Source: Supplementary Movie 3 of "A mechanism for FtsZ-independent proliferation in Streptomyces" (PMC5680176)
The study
Streptomyces is a filamentous bacterium that normally grows as a branching mycelium, with occasional cross-walls dividing the hyphae. The authors deleted ftsZ and used time-lapse microscopy to compare mutant and wild type, asking how the mutant's hyphae are organised and how they respond to damage.

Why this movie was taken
It is part of the basic description of the mutant, one of three movies in different media (here Difco Nutrient Broth). The supplement's description does not state the strain; the main text cites these movies for the ftsZ-null mutant. Mycelial fragments were loaded into a CellASIC ONIX microfluidic chamber with flowing medium (general setting 32 °C). The single greyscale fluorescence channel shows NADA (50 µM), a fluorescent D-amino acid that labels newly made peptidoglycan (cell wall). No lysozyme is mentioned for this movie. Images were taken every 5 min; 126 frames would span about 10.4 h if each is one time point. No clock or scale bar is visible in the first and last frames.

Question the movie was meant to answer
Does the NADA label reveal cross-walls in the hyphae of this strain in this medium, and if so, where and when?

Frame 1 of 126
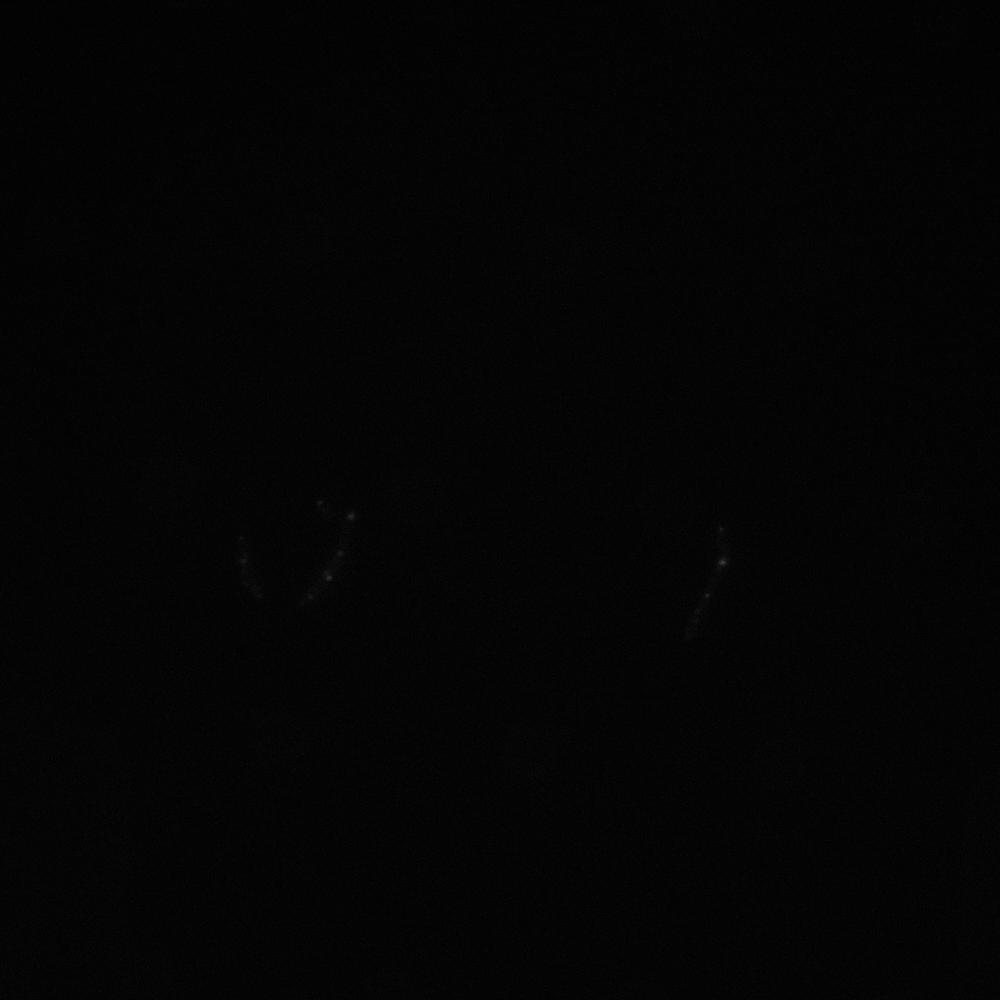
Streptomyces hyphae grow by inserting new peptidoglycan at their tips, where the protein DivIVA gathers the wall-building machinery, and they branch when a new DivIVA cluster forms on a side wall. In wild type, FtsZ rings guide the occasional cross-walls that split the mycelium into long, multigenomic compartments without separating them. This strain, probably the ftsZ-null mutant, should lack those rings, yet Streptomyces can survive without FtsZ because tip growth does not depend on division. Cell-wall transpeptidases exchange NADA into peptidoglycan, so a cross-wall made during labelling should appear as a bright band or line across a hypha, and a growing tip as a bright cap. The movie asks whether any such walls form.

At the start, the mycelial fragments carry very little label. Short curved stretches of hypha, two near each other and one apart, are only just visible, so they have probably had little time to incorporate NADA or have not resumed strong growth. Their signal is concentrated in small spots along the length and near some ends. These could be patches of wall synthesis, early branch sites or cross-walls too small to resolve, or non-specific signal. None can yet be identified as a septum, and a single frame cannot show growth.

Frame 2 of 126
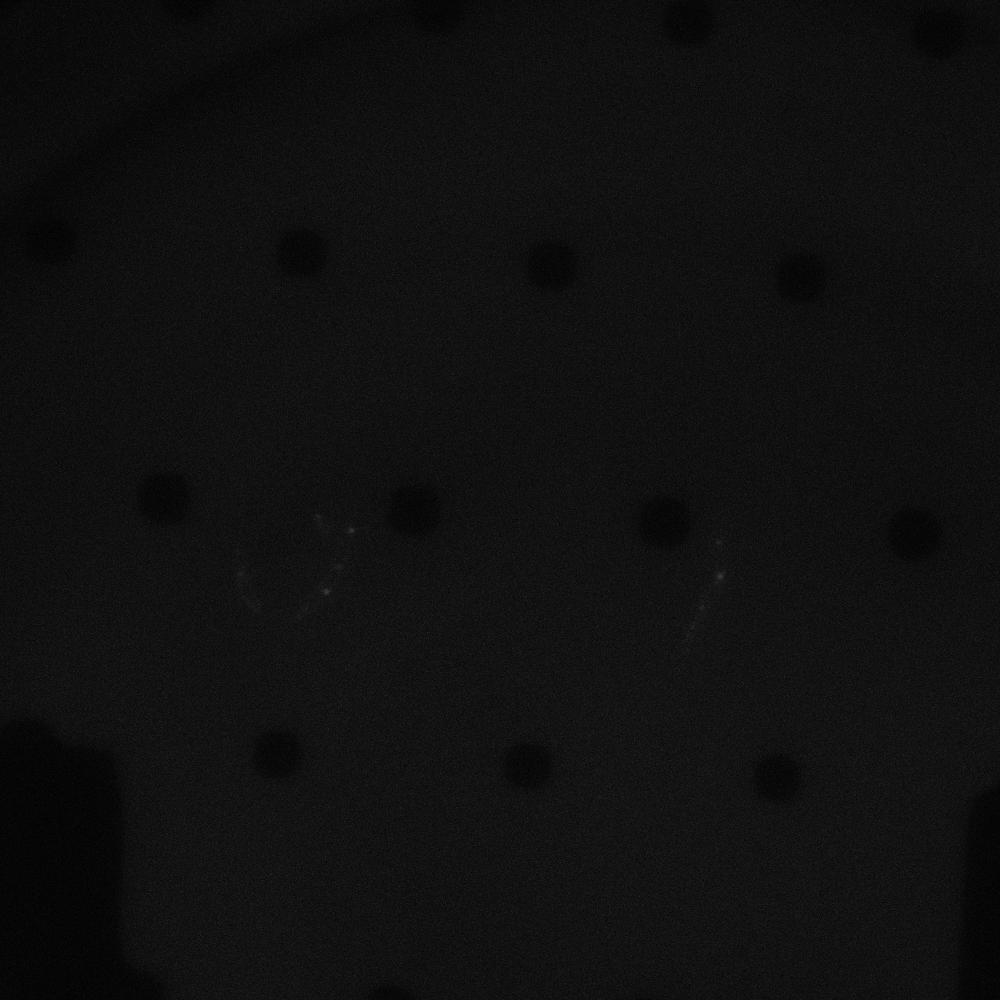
The hyphae have probably just met the label. The fluid between the chamber's support pillars now glows faintly while the pillars, which exclude it, stay dark, as expected if NADA-containing medium has flowed in. Free NADA fluoresces before it is built into wall, so this glow reports supply rather than synthesis. Incorporation still requires the small molecule to diffuse through the wall and transpeptidases to exchange it into peptidoglycan.

The hyphae show no clear response yet. They keep the same lengths, curves and main spots, with no new band or tip cap, and their common small displacement is drift rather than growth. Because the spots were present before the medium brightened, they are more likely autofluorescent material or earlier labelling than new wall, so my earlier suggestion that they mark early NADA incorporation now looks weaker. Cross-walls can be judged only from signal that builds up above this pattern and the brighter background.

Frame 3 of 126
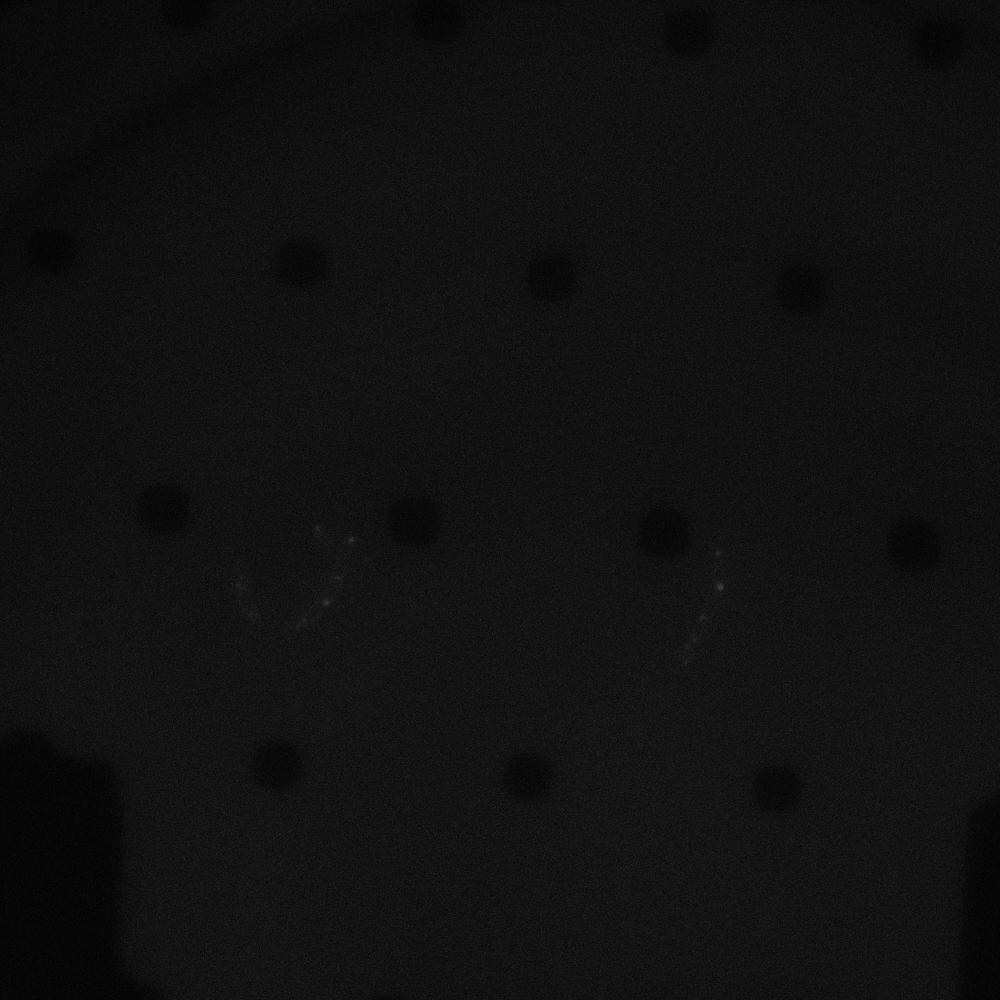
The hyphae still show no detectable new wall growth. The spots keep their order and spacing along each fragment, and no end brightens into a cap or extends beyond its earlier position relative to the pillars. Hyphae and pillars shift together, so the movement is stage drift. The medium is about as bright as before, so NADA supply seems to have levelled off and is probably no longer what limits labelling.

The fragments may be recovering from being broken and loaded, with few active tips. Alternatively, they may already be building wall too slowly to register in one nominal 5-min interval: even a growing tip would add only a short stretch of wall, and its label must stand out from free NADA. The stable spots fit material fixed in or on the hyphae, but their persistence alone cannot rule out older cross-walls. No septum can be identified yet.

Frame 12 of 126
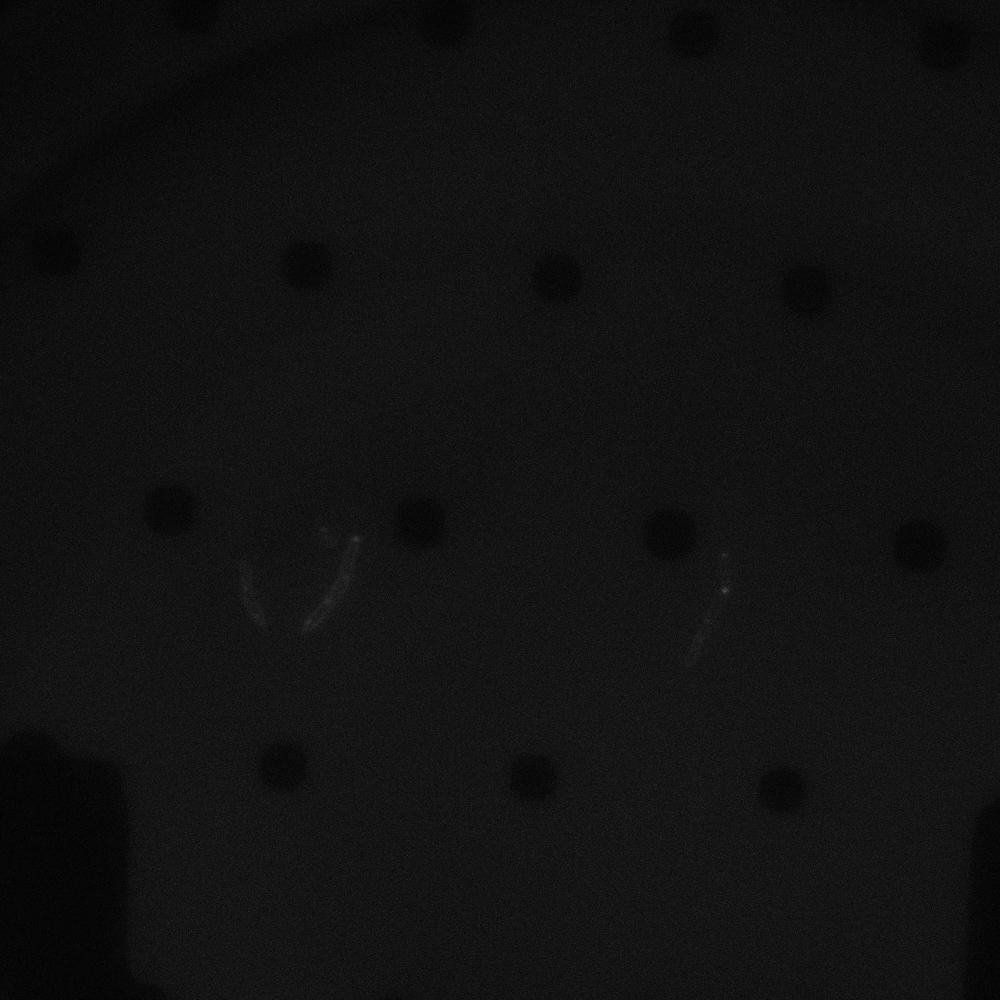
The fragments are now probably taking NADA into the peptidoglycan along their length, so transpeptidases appear active in existing side walls although the hyphae are not yet elongating. Over about 45 min, the isolated spots of the two neighbouring fragments gained a faint, continuous outline. This emerged gradually, most clearly in the longer one, where paired edges flank a dimmer interior, as expected from label in a cylindrical wall rather than in the cytoplasm. The distant fragment changed much less, so activity or focus may differ between them.

Transpeptidases can exchange D-amino acids into mature wall, as known in other bacteria, so side-wall label need not mean growth. Loosely bound dye could contribute. The longer fragment's ends are somewhat brighter, but neither advances relative to the pillars, so they may be recovering tips or broken ends. Some spots remain within the outline, yet none forms a clear line across a hypha, so no cross-wall is evident.

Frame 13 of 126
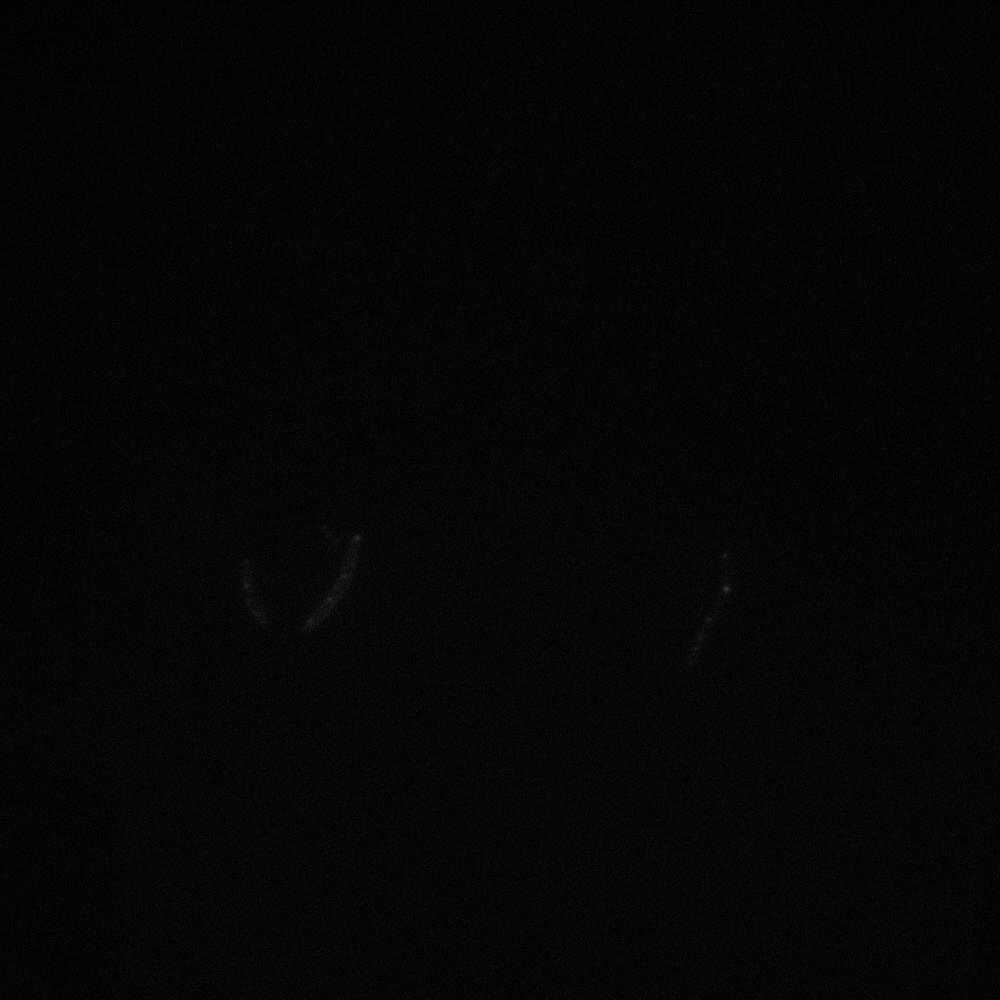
The free NADA has probably just been washed away, so what remains is label or other fluorescent material held by the hyphae themselves. Within one nominal 5-min interval the fluid dims until the pillars no longer stand out, yet each fragment keeps all of the signal it had above the medium. A general loss of illumination would have dimmed both together. In the longer fragment that signal had about doubled since the medium brightened, so most of the gain is bound rather than free dye, as expected if transpeptidases have built NADA into the side wall. Autofluorescence or NADA taken inside the cell could still contribute.

The interior of the longer fragment now looks filled, while its labelled edges are no dimmer than before. The dim core seen in dye was therefore partly cytoplasm excluding the bright medium, which suggests an intact membrane. The fragments have not lengthened. The spots, including a beaded row in the distant fragment, persist after washout, so they are not free dye, but none spans a hypha as a cross-wall.

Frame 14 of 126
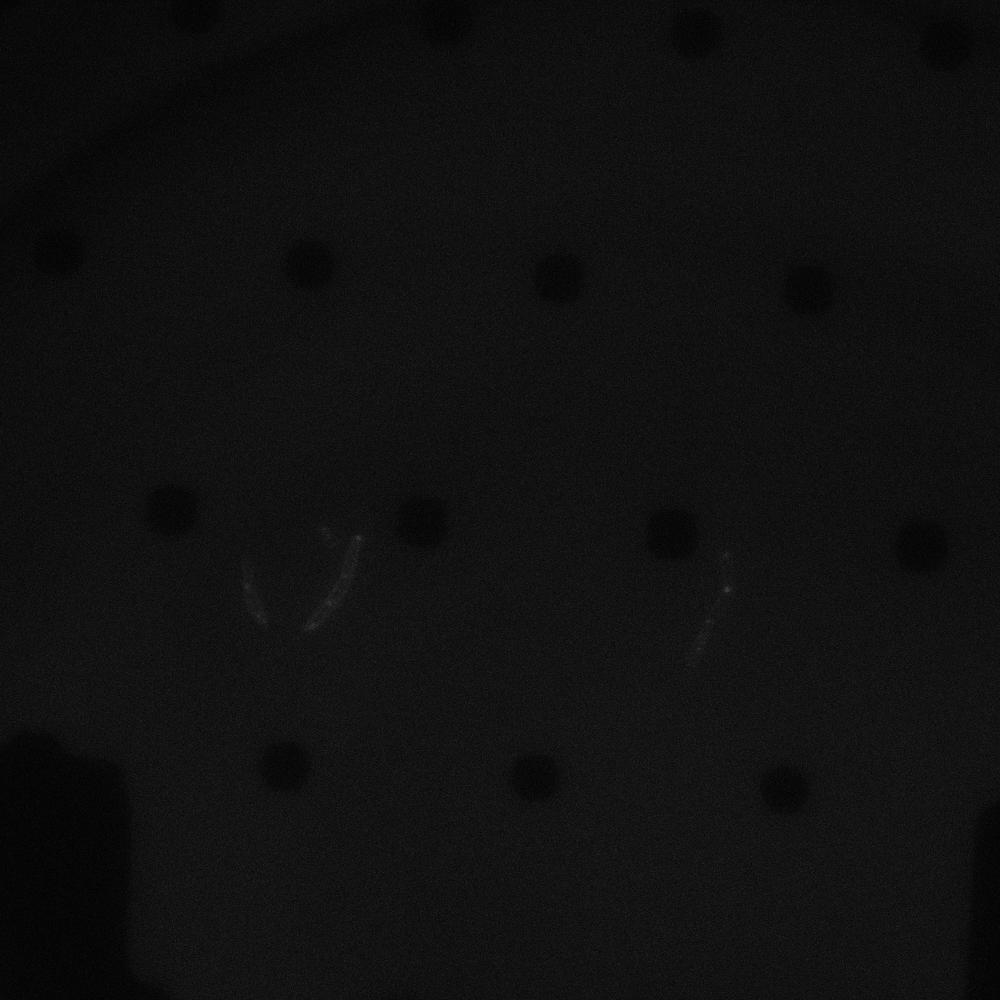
The fragments are again bathed in free NADA and still show no sign of growth: the pillars stand out dark against glowing fluid, while both neighbouring fragments keep their lengths and ends. The loss of NADA lasted no more than one sampled time point, so the supply was either briefly interrupted or is delivered in repeated pulses, and too little time passed without dye for any unlabelled wall to be recognised.

The return of dye hardly changes the signal the fragments carry above the medium. Loosely held dye should have left and come back with the fluid, so most of the faint label is firmly bound, probably in side-wall peptidoglycan. What changes is the interior: in part of the longer fragment the core again looks slightly dimmer than the edges, which fits cytoplasm that keeps the dye out behind an intact membrane. The spots keep their places with and without dye, so they are fixed in or on the hyphae, but none resolves into a line across a hypha, and no cross-wall is evident.

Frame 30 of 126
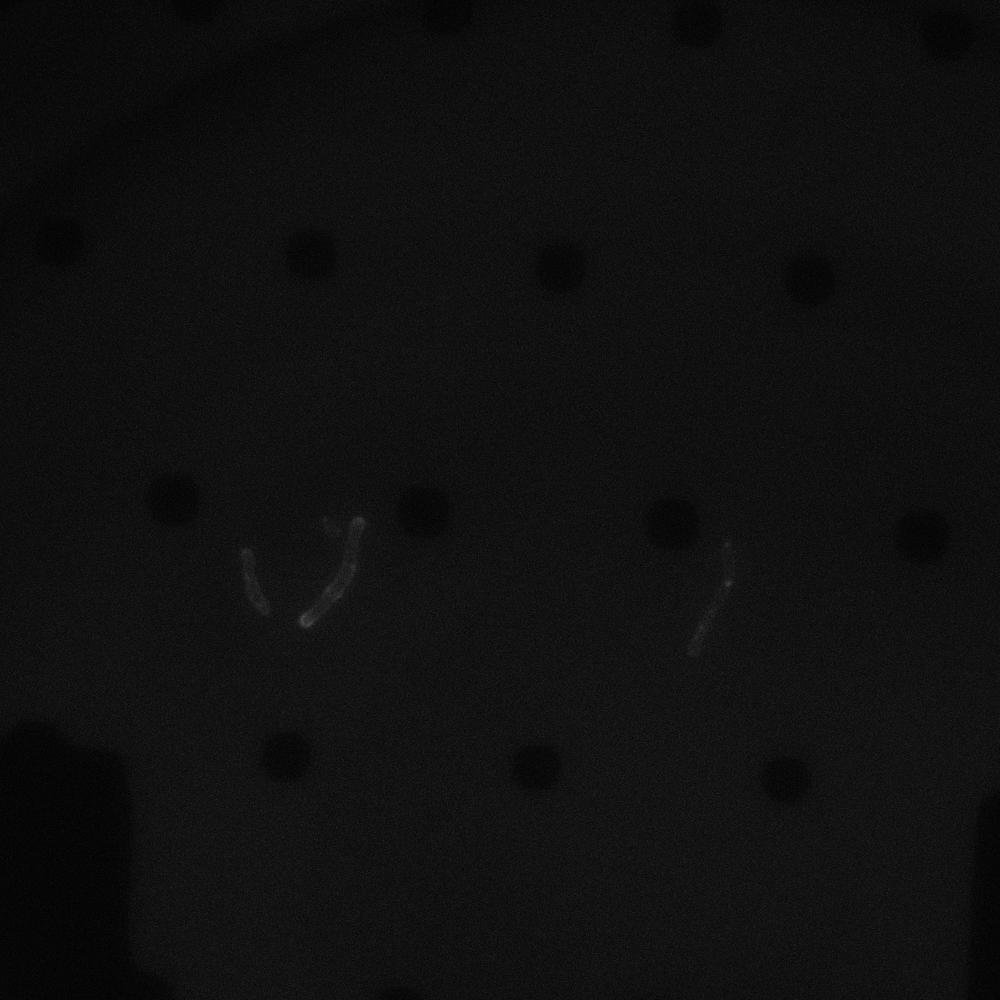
The longer fragment has probably restarted polar wall synthesis. Over a nominal 80 min, NADA builds up into a rounded cap at its lower end, appearing late and strengthening to the last frame, with a weaker cap at the opposite end. Relative to the pillars, the brighter end has moved slightly outward, consistent with early tip extension, though improved focus and contrast may exaggerate this. DivIVA has probably gathered wall-building enzymes at these ends; both could be rebuilt poles, since a fragment need not retain its original tip.

All three fragments gain a clearer wall outline, about 1.5- to 1.8-fold more label each, while the surrounding dye does not brighten, so incorporation along the side walls continues. The distant fragment gains in proportion but remains the dimmest and forms no cap, so slow side-wall exchange goes on there without a growing pole. Many spots have faded or merged into the outline, making them poor candidates for cross-walls. A patch at the longer hypha's bend may be local wall synthesis or a branch site, but no line clearly crosses any hypha.

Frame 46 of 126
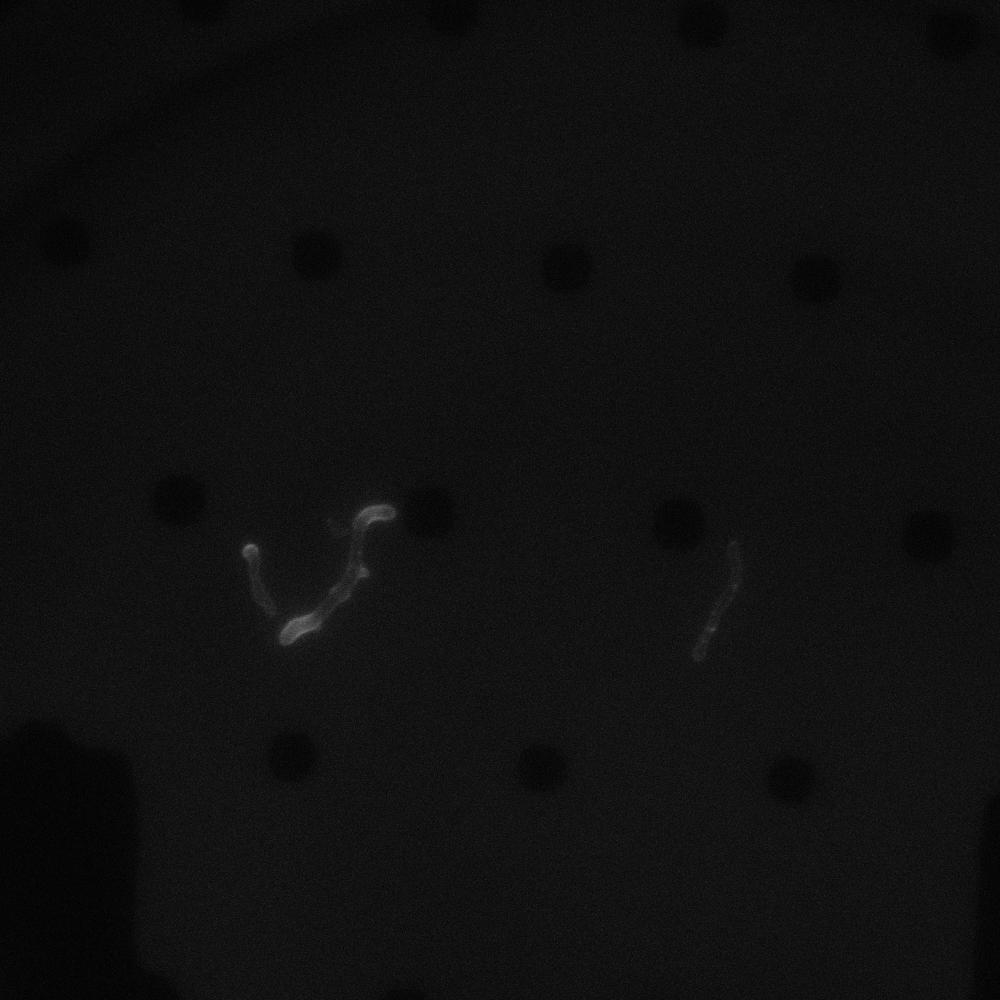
The longer fragment is now growing from both ends. Over a nominal 80 min its lower pole lengthens first and its upper pole follows, curving away from the old axis, each advancing relative to the pillars by a few hyphal widths. The extensions carry far more NADA than the old hypha and keep bright edges, as expected where new peptidoglycan is laid down, so the lower cap was indeed a growing tip. The extensions also look wider than the old hypha, perhaps because the recovering tips build a broader wall, though glare exaggerates width.

Late on, a small bud emerges from the bend, close to the earlier patch, supporting a branch site where DivIVA probably established a new pole. The shorter neighbour swells into a bright bulb at one end, perhaps before elongating, while the distant fragment still lags.

The step in label where new wall meets old is a growth boundary. No line spans the new, continuous-looking segments, so cross-walls are still not evident.

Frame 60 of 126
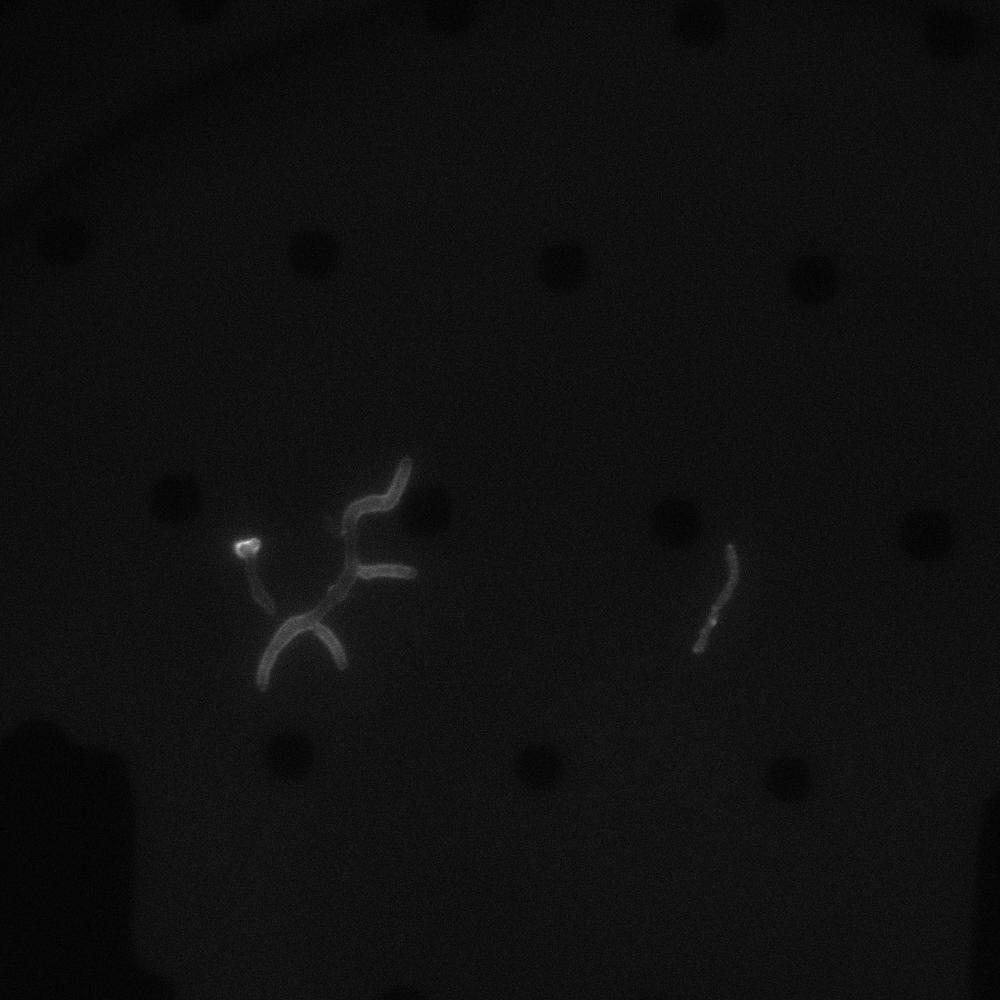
The longer fragment has become a small branching mycelium, with four growing tips in place of two. Over a nominal 70 min both poles keep extending, the bud at the bend lengthens into a side branch, and another branch emerges early from the outer side of the lower extension, near where new wall meets old. DivIVA has probably seeded poles at both branch sites. The upper tip turns sharply on reaching a pillar and grows on past it, probably steered by contact. The shorter neighbour fails to elongate: its bulb becomes lobed and intensely NADA-labelled while its stalk hardly changes, so wall is probably being added there without a focused tip.

The distant fragment has probably ruptured or become leaky, and so died. After hours of slow side-wall labelling, it more than doubles in brightness along its whole length within a single 5-min interval, its interior filling evenly, with no lengthening. Wall synthesis could not do this so fast; entry of NADA through a failed membrane could. A simple reading is that nothing inside sealed off part of the fragment, as expected of a hypha without cross-walls.

The new hyphae have labelled side walls but no clear crossing line. Brightness at the bend branch's base may mark the junction between old and new wall, so it is not convincing as a cross-wall.

